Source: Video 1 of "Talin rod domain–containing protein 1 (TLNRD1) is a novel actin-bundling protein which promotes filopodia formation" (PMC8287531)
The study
TLNRD1 is a little-studied protein that resembles the R7R8 region of talin, an adapter that links integrins to the cytoskeleton. The authors examine its structure, its binding partners, its relation to actin, and its behaviour in cells.

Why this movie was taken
It complements test-tube experiments with a view of the protein in a living cell. A human U2OS osteosarcoma cell expressing GFP-tagged mouse TLNRD1 (labelled TLNRD1-GFP in the frames) was plated on fibronectin, incubated for 2 h with SiR-actin to label the actin cytoskeleton, and imaged live on an Airyscan confocal microscope at 37°C. Left to right: the cell in the TLNRD1 channel with a dashed yellow box, then what appear to be enlargements of that box showing TLNRD1 (grey), SiR-actin (grey), and the merge (TLNRD1 green, actin magenta). One picture every 16 s; the printed clock runs from 00:00 to 10:24 (min:s). Scale bar in the left panel 25 µm.

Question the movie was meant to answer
Where is TLNRD1 in a living cell, and how does its distribution compare with that of actin over time?

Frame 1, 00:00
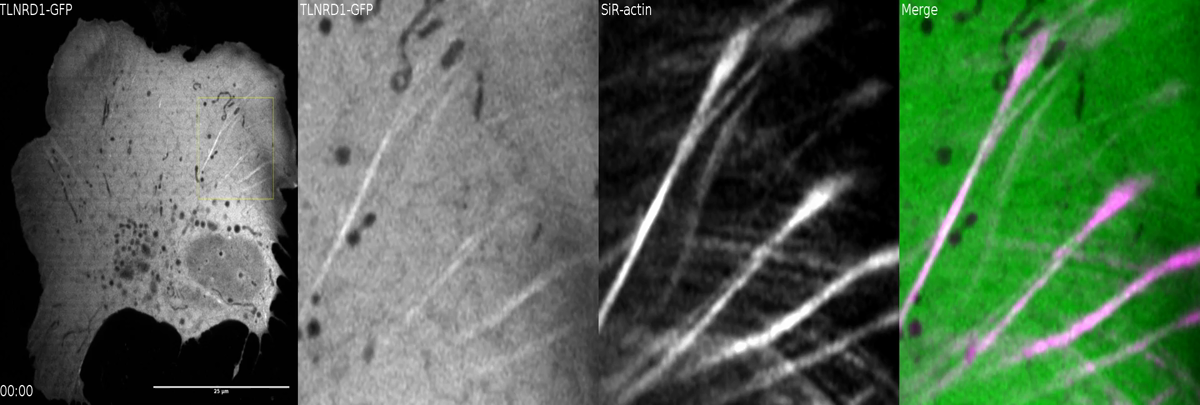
This well-spread osteosarcoma cell sits on fibronectin and carries radial bundles of actin filaments that flare near the cell margin. In U2OS cells such bundles can be dorsal stress fibres, which lengthen by actin assembly at an adhesion at their outer end and lack myosin II, or ventral ones, which are contractile and anchored at both ends (PMC4714978). The shape here suits the dorsal type, but only a marker or their motion could tell. Talin's R7R8 region itself binds actin, so its relative TLNRD1 might do so too; the movie tests whether it associates with actin in a living cell and follows it as bundles change.

At the start, most TLNRD1 appears to be a diffuse cytoplasmic pool, dimmer in the nucleus and excluded from round and worm-like organelles, probably vesicles and mitochondria. A smaller fraction lines up with the thick SiR-actin bundles, rising about 15–30% above the pool beside the inner shafts, as expected if binding is partial or exchanges with soluble protein. The match is uneven: relative to actin, TLNRD1 is strongest on the inner shafts and weaker at the actin-rich flares, least of all on the middle bundle's, while the fine crossing filaments show only a trace. Those flares are probably adhesion sites, though no adhesion marker confirms this. Overexpressed GFP fusion may inflate the soluble pool, and one frame cannot show whether the bound fraction is stable or turning over.

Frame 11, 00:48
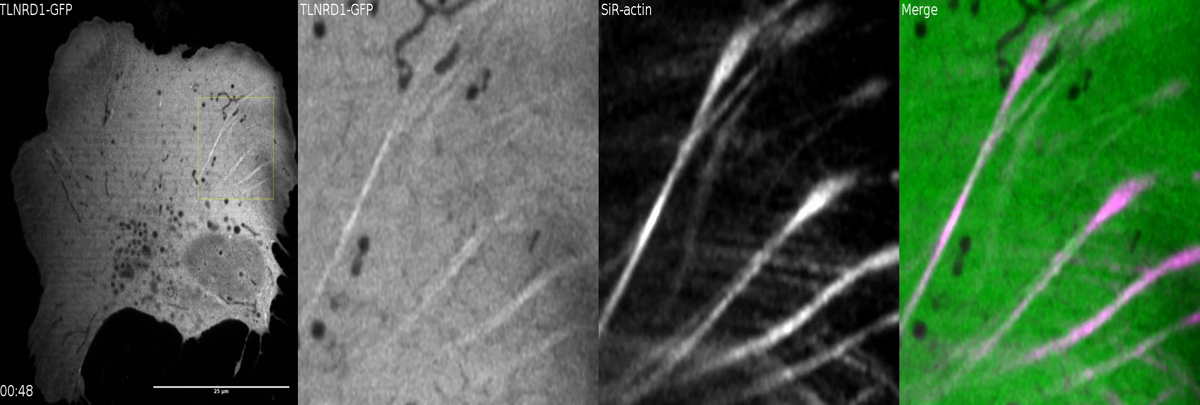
The stress fibres hold their positions and TLNRD1 stays with them: over 48 s the same shafts carry the same faint TLNRD1 lines, and the flared ends remain rich in actin but poor in TLNRD1. The association is therefore not a momentary coincidence, although a steady line could still hide individual molecules binding and leaving within seconds. The slight loss of SiR-actin signal, spread across thick and thin bundles alike, is more likely bleaching or focus drift than disassembly.

The cytoplasm around these stationary bundles is far livelier. The worm-like organelle, probably a mitochondrion, uncoils its loop and bends again, while the paired bodies beside the longest bundle shift and turn. TLNRD1 fills the space they leave by the next picture, 16 s later, leaving no trail. That supports a freely diffusing soluble pool, from which the bundle-associated fraction could readily be replenished.

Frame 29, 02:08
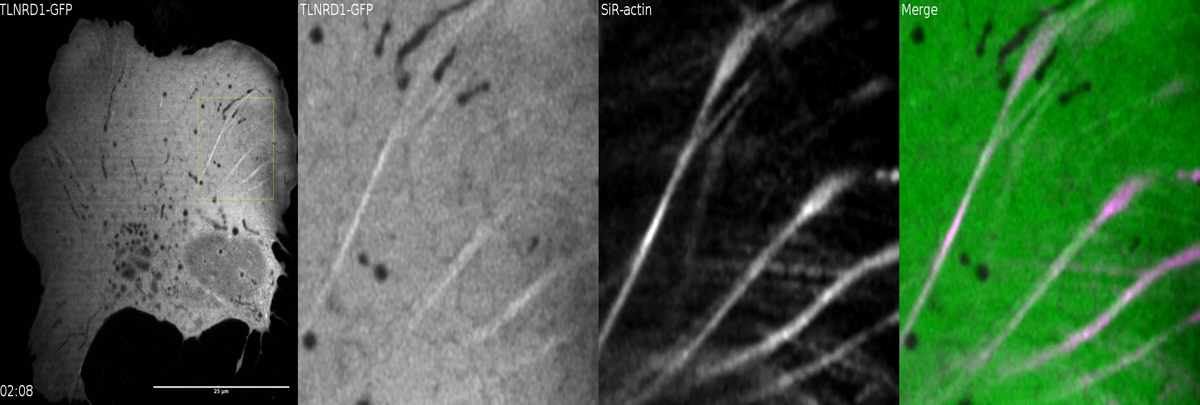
A pair of compact actin bodies arrives from the side of the cell margin and moves toward the middle stress fibre. One enters as a curled, bright body after 00:48; by 02:08 two beads lie in line, the inner and fainter one about 1 µm beyond the flare's outer limit. They could be actin carried in from a margin protrusion or ruffle; their origin lies outside the enlarged region.

The stress fibres themselves also flow. Brighter and dimmer stretches along the shafts creep inward at roughly 0.2–0.4 µm/min while the outer ends stay put. In other U2OS cells dorsal stress fibres lengthen from their adhesions at about 0.25 µm/min (PMC4714978), so these bundles may be growing at their outer ends and feeding filaments inward. SiR-actin falls a little more at the flares than along the shafts in this interval, but since 00:00 both have lost about a quarter, so bleaching can explain most of it and there is no clear local disassembly.

TLNRD1 keeps its lines on the same shafts while their actin creeps past, so the association survives flow, whether by retention or exchange.

Around them, the looped probable mitochondrion opens into a smoother arc by 01:36, and the paired cytoplasmic organelles leave the longest bundle, bending and changing shape. By 02:08 they look separate, though a thin, out-of-focus link cannot be excluded, so fission is unproven.

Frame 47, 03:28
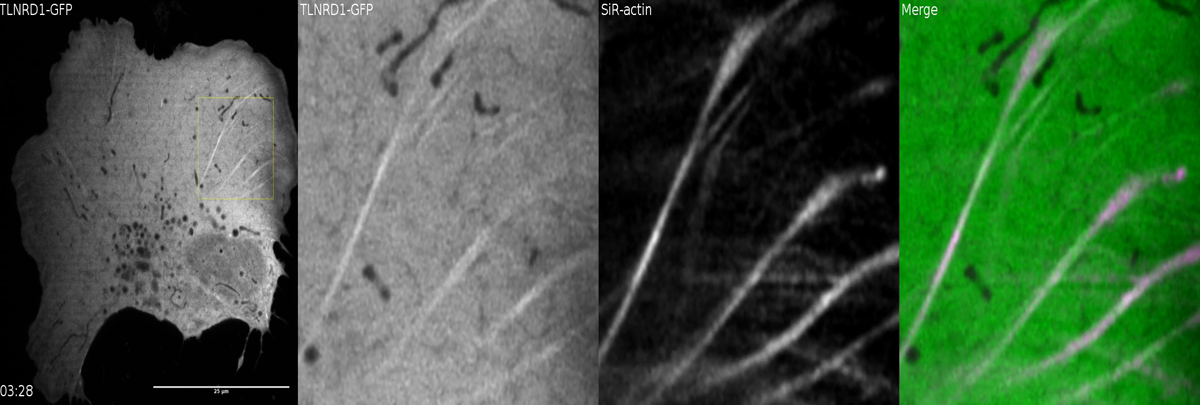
The pair of actin beads keeps moving inward toward the middle stress fibre, the brighter outer one travelling about 0.8 µm in 80 s, until a faint actin bridge joins the inner bead to the flare. The fibre's own end has not moved out or changed into a spot: a separate actin body is being delivered to it. This speed, about 0.6 µm/min, is faster than the inward creep along the shafts, so the beads are probably riding actin flow from the margin or being drawn along a connection.

Between the bundles, fine crossing filaments also drift toward the cell interior and rearrange: a beaded pair becomes mainly one straight strand, with faint arcs beside it. In U2OS cells, transverse arcs flow inward and fuse as they go (PMC4714978), and these strands could be such arcs.

TLNRD1 still marks the thick shafts. It also lines faint crossing strands between the outer parts of the middle and curved bundles, where SiR-actin is weak, and these drift inward with the matching actin. The signal is slight, about 10% above the cytoplasm beside it, but its shared motion with actin argues against chance.

The paired organelles were probably never divided: by 02:40 they form a dumbbell with a thin neck, then shorten into a compact rod by 03:28. That argues against fission and favours one flexible organelle, although rejoining cannot be excluded.

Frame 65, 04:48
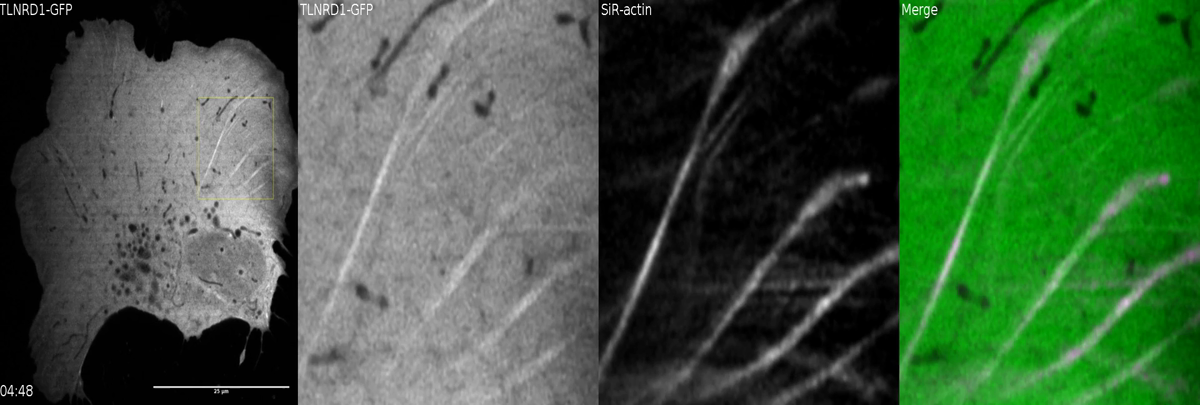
The actin beads now join the middle stress fibre's outer end. The brighter one glides about 0.8 µm inward over 80 s, close to its earlier pace, while the fainter bead ahead of it merges into the flare, so that the fibre appears to end in a bright spot. This is docking of an independent actin body, and the spot's movement is no evidence that the fibre's anchorage slips. The bundle may gain filaments this way; in other cells actin from filopodia can be reused to build stress fibres (PMC3718327), though the nature of this body is unknown.

Behind the flare, actin features keep creeping inward along the shaft and the crossing strands drift the same way, as in a lamella with steady inward actin flow. The lower part of the longest bundle has also swung sideways by roughly a micrometre since the start, so bundles are carried as well as fed.

TLNRD1 stays on the shafts, traces the slim strands splitting from the longest bundle, and continues along a thin curved fibre past that bundle's flare. It follows the drifting crossing strands too, but is not clearly enriched on the incoming spot. The merge looks less actin-dominated mainly because SiR-actin fades.

The compact rod-shaped organelle stretches, appears as two separate bodies around 04:16, then shows a neck again, supporting one flexible organelle.

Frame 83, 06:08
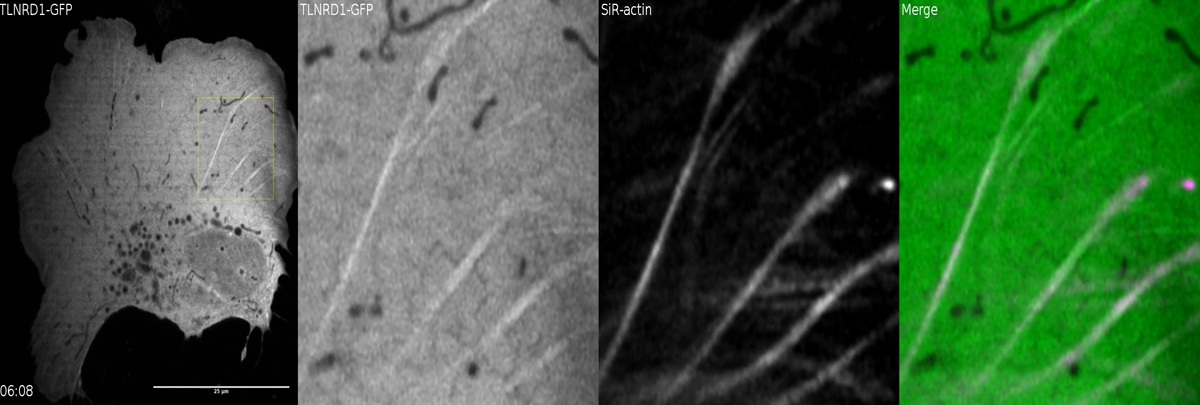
The docked actin spot becomes part of the middle stress fibre: it travels about another 1 µm inward in 80 s, reaches the flare by 05:20 and forms its bright end by 06:08. What looks like a shortening tip is mostly this arriving actin sliding in along the fibre. The shaft stays straight and continuous, with no sign of sudden release.

A second compact, intensely SiR-actin-positive spot enters the field by 05:20, first with a short curved tail, and follows much the same route, lying about 2 µm behind the first. Two bodies arriving one after the other suggest a repeated process toward the margin, perhaps protrusions or ruffles collapsing into the inward flow. An actin patch on a membrane is another possibility; the source lies outside the field.

TLNRD1 shows no matching accumulation on the second spot, so abundant actin alone does not predict its enrichment. It stays on the thick shafts and slim side strands, and still lines fine crossing strands that have drifted farther inward. This favours filament organisation or accessory proteins as determinants, although the soluble pool could mask weak binding to so small a structure.

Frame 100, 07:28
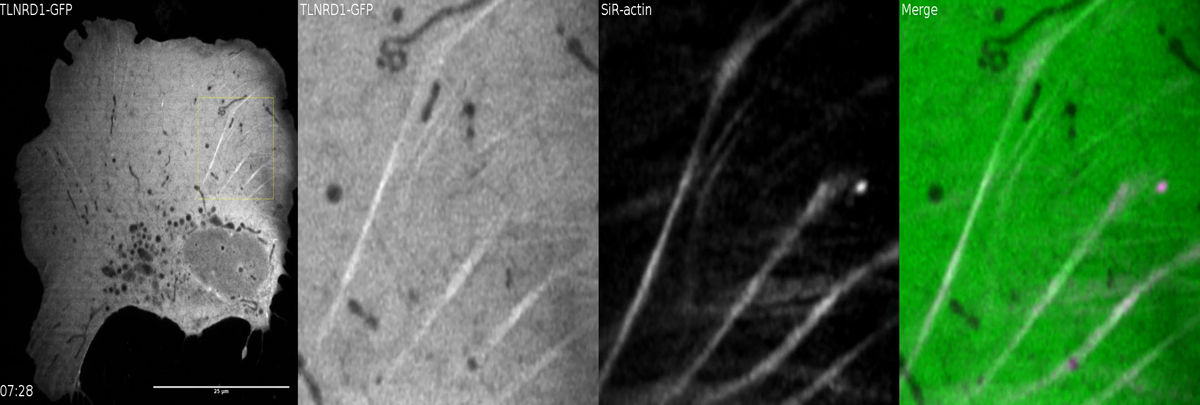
The bright actin at the middle stress fibre's end keeps moving inward, about 0.8 µm in 80 s, and leaves a fainter stretch of actin at the flare's original place. The fibre's outer end therefore has not retracted: dense actin passes along it while the presumed anchorage site keeps some filaments. That fits inward flow through a persistent attachment better than an anchorage being lost, though no adhesion marker is present.

The second actin spot comes in faster, about 1.3 µm in the same time, and closes on the bright end from about 2 to 1.5 µm. It still gathers no visible TLNRD1. Faster flow nearer the margin would explain the closing gap, and so would a shortening connection.

TLNRD1 stays on the shafts and follows the slim side strands. The lines look brighter at 07:28, but the whole cell's GFP signal rises by several per cent at that picture, while the longest shaft stays about 30% above its surroundings. More binding there is therefore not supported.

On the curved bundle, an actin-dominated spot in the merge coincides with an organelle that excludes TLNRD1, so it need not mean lost binding.

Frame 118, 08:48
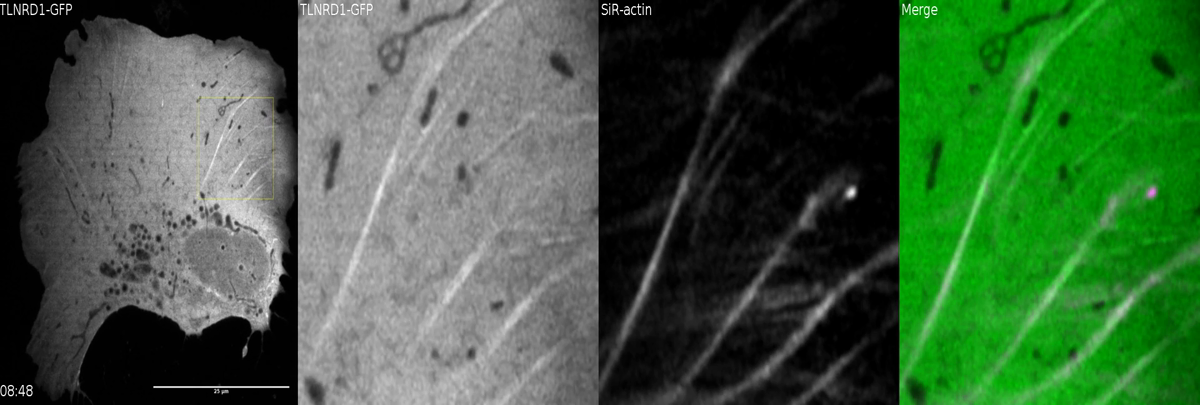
The middle stress fibre's bright end continues inward by about 0.7 µm and develops a kink where it meets the fainter actin still occupying the flare. The second actin spot slows, moving about 0.5 µm in 80 s, and comes up beside that faint stretch, so the end looks hooked. The spot may have met the resistance of the attached bundle, or a linkage may be bending it; which pulls on which cannot be seen. The shaft stays straight and the spot remains TLNRD1-poor.

The cell margin is active too. A notch opens in the edge near the outer side of this region, while the front margin elsewhere advances about 2 µm.

A probable mitochondrion crosses the longest bundle around 07:44–08:00. Actin continues through the overlap, but TLNRD1 signal dips there and is restored where the organelle has moved on by the next picture. A similar dip on the curved bundle shifts with its organelle. These dips therefore reflect cytoplasm displaced by organelles, not lasting loss of binding. The rapid recovery fits a mobile pool but cannot measure exchange on actin.

TLNRD1 otherwise keeps to the shafts and also marks a slim strand beyond the longest bundle, along which faint SiR-actin runs to a small flare.

The dumbbell-shaped organelle there separates into two bodies about 2.5 µm apart without a visible neck, making fission more plausible than before.

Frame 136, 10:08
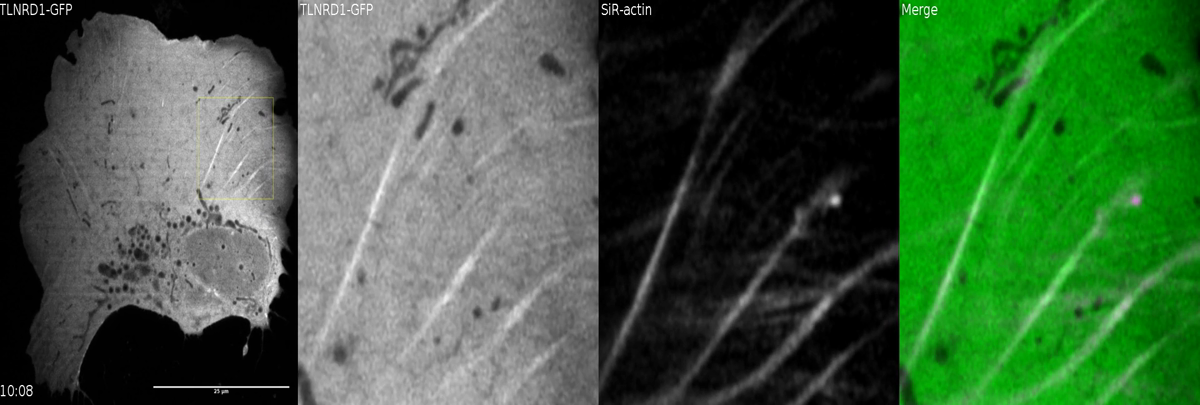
The second actin spot keeps travelling inward, about 0.8 µm in 80 s, and now overlaps the faint outer stretch of the middle stress fibre, as the first spot did before it merged. The kinked bright segment also moves inward and thins, while faint actin still marks the flare's original place to within about half a micrometre. So the hooked appearance comes from actin bodies at different stages of the same inward movement, and it does not show that the fibre's end has collapsed. The spot dims little more than the bundles do, which bleaching can explain.

TLNRD1 stays on this shaft and the neighbouring thick ones but does not gather on the spot or in the kink. Its association continues to favour elongated bundles, thick or fine, over compact actin.

Outside this region the notch in the cell margin deepens by 1–2 µm, and the front margin elsewhere keeps advancing, so the cell is reshaping its edge while the bundles persist.

A probable mitochondrion narrows into beads, travels roughly 4 µm toward the longest bundle by 09:20, then becomes a thick rod that slows beside it. The burst and stop suggest motor transport along unseen microtubules. The round body stays apart from its former partner, which fades from view, supporting separation without proving fission.

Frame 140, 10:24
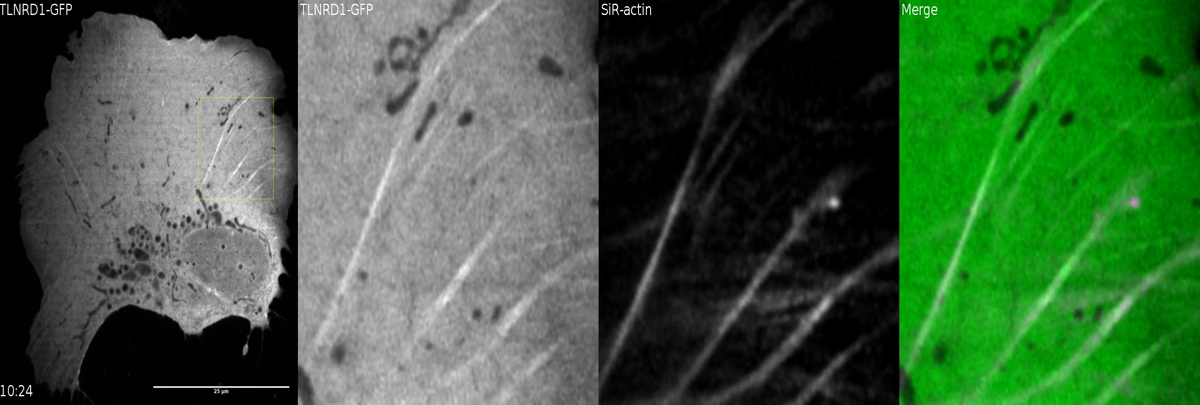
The actin bundles keep their arrangement over this last 16 s, and the second actin spot moves another 0.1 µm or so inward, close to its recent average, so its movement has not clearly stopped. Faint actin still extends outward past the spot along the middle fibre's flare. TLNRD1 remains on the same shafts and slim side strands, and is still not enriched at the spot.

The organelles are again the most active part. Beside the longest bundle, the tangled probable mitochondria draw into a ring about 1 µm across. The neighbouring thick rod shifts about 0.3 µm and the round body about 0.5 µm, while the slimmer rod stays put. This could reflect membrane bending or brief motor tugs.

Across the movie, TLNRD1 has a large, apparently mobile cytoplasmic pool and a fraction that persists on actin bundles, including fine crossing strands, as their actin flows inward; it is weaker relative to actin at the flares. That fits association with bundled actin in the living cell, but co-localisation cannot show direct binding, whether TLNRD1 makes the bundles, or how fast it exchanges.

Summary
TLNRD1 fills the cytoplasm of this spread osteosarcoma cell, is dimmer in the nucleus, and keeps a smaller fraction on thick actin bundles from 00:00 to 10:24. On the longest inner shaft it stays about 30% above the cytoplasm beside it. It is weaker relative to actin at the flares, most clearly the middle one.

The bundles are not static. Actin features creep inward along the shafts at roughly 0.2–0.4 µm/min while the flares keep their places, and fine crossing strands drift the same way. This resembles dorsal stress fibres, which lengthen from adhesions at about 0.25 µm/min, and inward-flowing transverse arcs in other U2OS cells (PMC4714978); adhesions and myosin are unlabelled here.

Compact actin bodies also travel in from the margin side at roughly 0.4–1 µm/min. The first enters by 01:36 and merges with the middle flare by 06:08. The second enters by 05:20 and overlaps the kinked end by 10:08. Faint actin remains at the flare throughout, so retraction or failure of the anchorage is not shown. Probable mitochondria meanwhile displace soluble TLNRD1, which refills their path within 16 s.

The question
The movie answers this clearly for location, partly for dynamics. TLNRD1 is mostly cytoplasmic, with a fraction along actin bundles at every time. The match extends to fine crossing strands, where TLNRD1 is about 10–15% above its surroundings from about 02:08 and moves with the faint actin. It is incomplete: the second actin spot shows no clear enrichment from 06:08 to 10:24. The merge shifts toward TLNRD1 largely because SiR-actin dims to less than half along the bundles, flares and shafts alike, so it does not prove recruitment. Co-localisation cannot show direct binding, bundling activity or exchange rate; without a GFP-only control, filament density or cell thickness might contribute to the faint lines. Later work reports that TLNRD1 binds and bundles actin as a dimer, and that CCM2 binding holds it in the cytoplasm of endothelial cells (PMC11252447), one possible reason for a large soluble pool.

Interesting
1. TLNRD1 distinguishes between actin structures: thick shafts and fine strands carry it, while the second compact spot shows none and the middle flare little. Filament spacing, tension or competing cross-linkers could decide this. I am moderately confident of the pattern, not the cause. Compare TLNRD1-to-actin ratios with alpha-actinin, myosin and paxillin markers, and acutely inhibit myosin.

2. Actin bodies come in from the margin side one after another and dock at the same fibre, whose faint outer end persists. They may be actin from protrusions being reused in a stress fibre, or membrane-linked patches. The motion is clear; their identity is a guess. Image the margin with actin, fascin, paxillin and a membrane marker, and photoactivate actin at the flare to test whether filaments flow out of a fixed adhesion.

3. TLNRD1 lines persist on bundles whose actin is moving. It could ride with the filaments or bind and leave continually. Confidence in the persistence is high, in either mechanism low. Bleach TLNRD1 and actin together on one shaft and compare recovery with the flow, alongside a mutant of TLNRD1 that cannot bind actin.

